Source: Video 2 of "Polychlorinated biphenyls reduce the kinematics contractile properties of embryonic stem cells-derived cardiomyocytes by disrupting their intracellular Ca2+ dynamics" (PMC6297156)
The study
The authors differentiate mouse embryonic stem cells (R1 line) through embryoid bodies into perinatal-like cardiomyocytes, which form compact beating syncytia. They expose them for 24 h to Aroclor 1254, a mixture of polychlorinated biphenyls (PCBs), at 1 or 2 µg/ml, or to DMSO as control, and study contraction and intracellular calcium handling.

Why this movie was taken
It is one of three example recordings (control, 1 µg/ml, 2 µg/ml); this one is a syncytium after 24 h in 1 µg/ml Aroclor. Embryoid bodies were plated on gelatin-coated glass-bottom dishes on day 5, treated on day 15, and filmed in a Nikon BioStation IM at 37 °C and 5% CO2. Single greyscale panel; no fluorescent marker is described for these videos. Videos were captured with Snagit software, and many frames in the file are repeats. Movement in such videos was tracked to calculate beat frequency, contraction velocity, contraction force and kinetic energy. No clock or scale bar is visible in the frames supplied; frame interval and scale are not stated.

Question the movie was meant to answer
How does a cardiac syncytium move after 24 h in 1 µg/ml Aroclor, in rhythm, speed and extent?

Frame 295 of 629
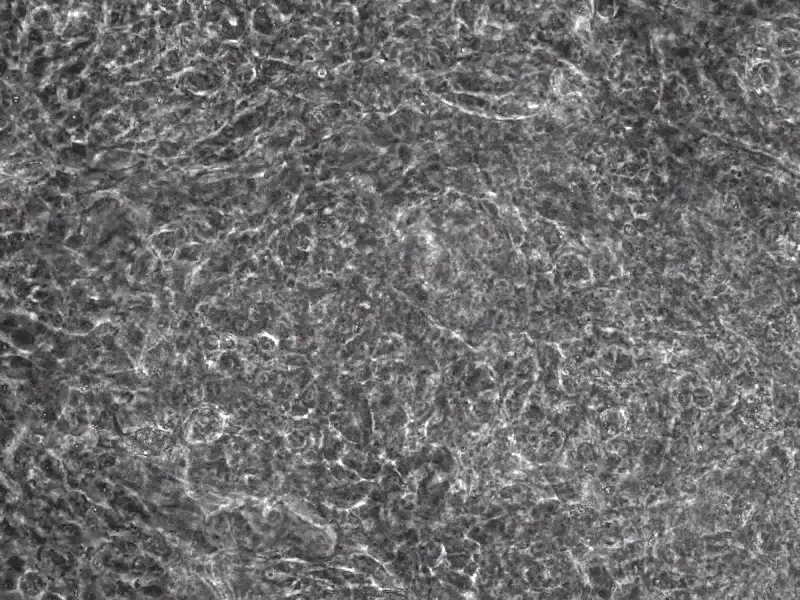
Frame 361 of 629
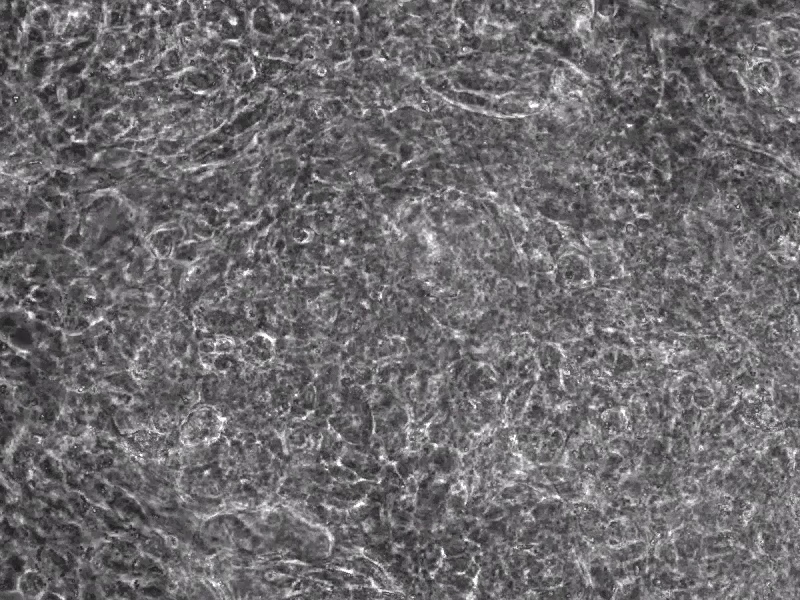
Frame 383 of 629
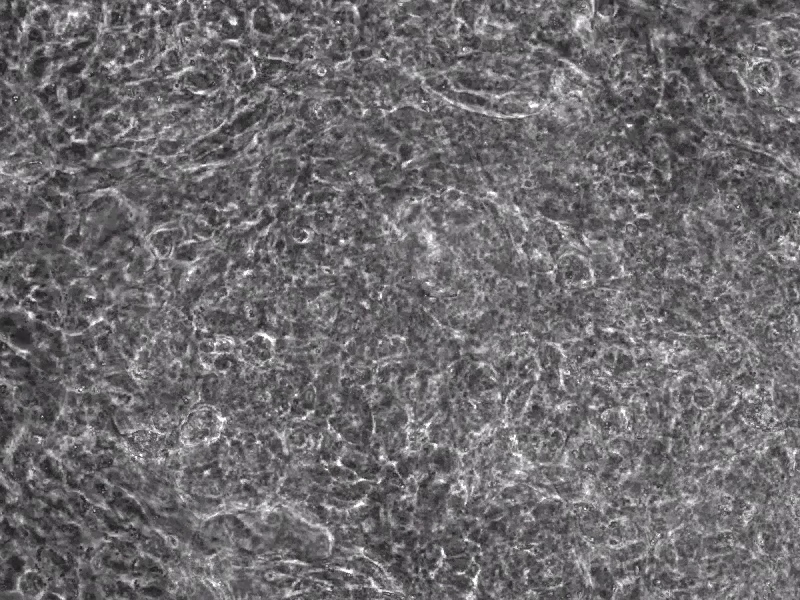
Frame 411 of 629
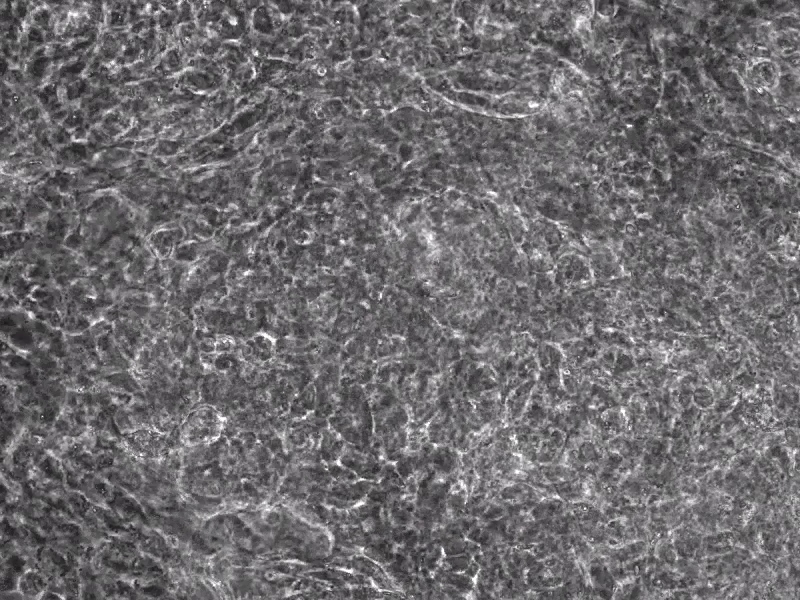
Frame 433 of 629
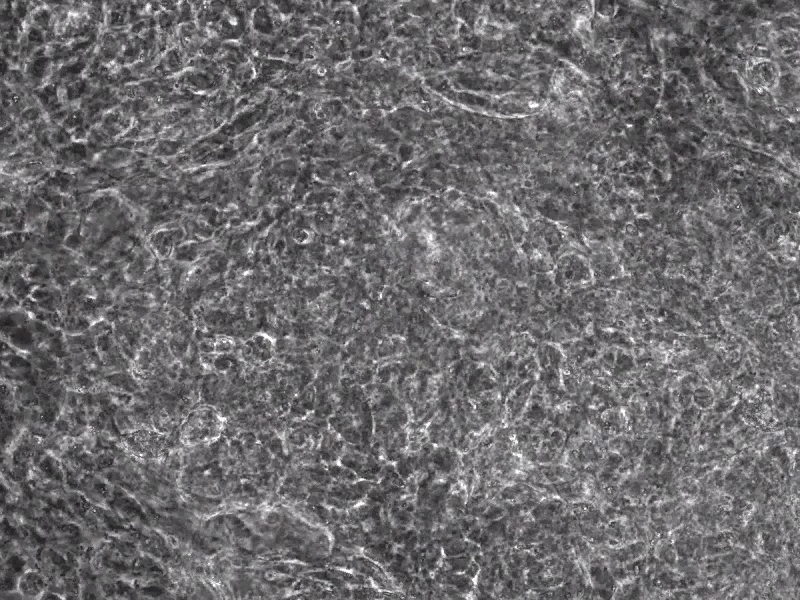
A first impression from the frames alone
The faint view recurs every fourth beat, probably as stroboscopic sampling of a very regular pacemaker. The notes put reduced, recoil-type views at 279, 351, 429 and 507. These are four beats apart each time, at 72, 78 and 78 frames. The beats between them are mostly fuller, although 409 and 489 were caught at only a little over half. If new images arrive about every two frames, a cycle near 9.5-9.75 images would return to the same sampling phase about every four beats. The larger rounded cell has already recovered more in the reduced views, which supports late sampling over weak calcium release. A slow phase slip could likewise explain the cluster of three poorly caught beats at 115-149. If so, the pacemaker is steadier than the 18-20-frame scatter suggests, and beats could be pooled by phase to recover a finer contraction waveform. A real four-beat modulation of force is less likely but would be biologically striking. The pattern is imperfect, because 585 is strong.

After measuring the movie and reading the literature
Faint heartbeats are probably badly timed camera samples
In a film of beating heart-cell tissue, 11 of 13 faint-looking beats show the pattern of tissue already springing back, so they were probably seen late rather than being weak, and their apparent every-fourth-beat pattern is short-lived and does not reveal a clock-like pacemaker.

The test that would settle this, filming the contraction peaks at high speed, cannot be run here, and the constant-period test came out against a very regular pacemaker over the whole film. What follows concerns the 34 beats of this movie, with two sister movies as checks.

A patch left of the central mound pulls inward and springs back so fast that often one decoded image catches each beat. The reader is right that 279, 351, 429 and 507 are reduced (.53, .28, .18, .35 of full) and four beats apart. They are not special: 13 of 34 beats are caught below .6, and the neighbouring steps, 209 and 585, are full. Lag-4 correlation is strong in the chosen window, marginal after scanning windows and lags (p=.05), not significant over the film (p=.12), and not significant in either other movie.

Why faint? During recoil the upper cells stay displaced while the larger-cell region below has relaxed. A classifier built from frames next to seen strong peaks gets 9 of 9 known frames right when held out. It puts 11 of 13 faint beats, including all four named, on recoil, and two (149, 409) on the rise; none best matches a scaled-down peak. In the 2 µg/ml movie 11 of 13 faint beats are again recoil-type; the control could not be tested. Late sampling is thus the best explanation for most faint views. That the unseen peaks were full, and calcium release normal, is inference.

Several measurements cut the other way. A free phase fits better than a free amplitude, but its curve is unphysical and two fits place three named beats on the rise, against their fields. Late tails are equal after faint and strong captures, but compression blurs this, and the first frame after differs (.100 versus .179). Beats 149 and 189 do not fit one curve on an even clock; uneven capture, visible at 57/59, or occasional weaker beats could explain that.

The pacemaker claim fails beyond nine beats. From 351 to 507 a 19.6-frame period fits within 0.8 frame; over the film the misfit is 5.2 frames, over 279-507 it is 2.6. Either the rate changes or the capture clock wanders. Phase correction hardly tightened the rhythm, so a finer waveform should not be recovered from this file.

The paper plots group means only; no figure shows a displacement trace or sampling check. Phase pooling of under-sampled hearts is established. The finding is a caution: beat-by-beat strength cannot be read from this posted video. Whether the original recordings share the limit is untested.

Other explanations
1. True four-beat modulation of force (about 2%). For: lag-4 .62 in 279-507. Against: 209 and 585 are full, film-wide p=.12, 0 of 2 other movies, 4 of 4 named views recoil-type.
2. Some of the four named beats truly weaker, no four-beat rule (about 12%). For: free amplitude improves the fit to .022; 149 and 187/189 are awkward for an even clock; a weak beat also sampled late would look the same. Against: variable interval fits better (.015), equal late tails, recoil fields.
3. Constant pacemaker over the film with only sampling scatter (about 8%). For: 351-507 (9 beats) fits within 0.8 frame. Against: misfit 5.2 frames over 34 beats, 2.6 over 279-507; three 16-frame gaps in a row before 295, then mostly 20; phase correction hardly reduced gap SD (1.39 to about 1.2). Survives only if the capture clock wandered.
4. Compression, drift or focus creating the reduced views: not supported. Keyframe steps exist, but displacements are 14-40 times the rest noise and spatially organised.
5. Origin of the four-beat spacing: chance arrangement of phases (about 55%) or brief phase locking in 351-507 near 9.75-9.8 two-frame intervals per beat (about 40%); untested, since image times are not recorded.

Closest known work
Nearest opened: PMC6340645 (passages read), mouse echocardiography: brief systolic events are under-sampled, beats can be pooled by phase for temporal super-resolution, and phase estimation breaks down below about 5 frames per cycle. Same principle; differs in ultrasound, regular 233 FPS frames and ECG validation. What is left as new is only the diagnosis that this posted video is affected.
PMC4312577 (passages read): the marker-tracking method on mouse beating syncytia by an overlapping method lineage; passages found do not discuss under-sampling.
PMC3984432 (opened by word search): digital image correlation of iPS cardiomyocyte beating; nothing on aliasing found.
Not opened, abstract openings only: PMC13667705 (equivalent-time stroboscopic sampling of vibration); PMC11666346 and PMC10751849 (alternans in iPS cardiomyocytes; higher-order rhythms in human ventricles), relatives of the rival and not matched here; PMC5943481 (bisphenol-A, neonatal cardiomyocytes).

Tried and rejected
Single free-phase curve on an even 2-frame clock: low error but double-humped and non-unique, so no waveform is claimed. Phase-corrected beat times: gap SD only 1.39 to about 1.2 frames; over 279-507 residual SD 1.44 to 1.47 (phase only) or 1.21 (phase plus interval), so no steadier pacemaker revealed. Post-beat tail as sole proof: weakened by keyframe lag. Recoil test in the control: 0 reference frames. Small control excursions may be missed, so its 14-16-frame gaps are probably skipped beats. Odd/even frame comparison: impossible, only every second frame decoded, so "a new image every two frames" is untested.

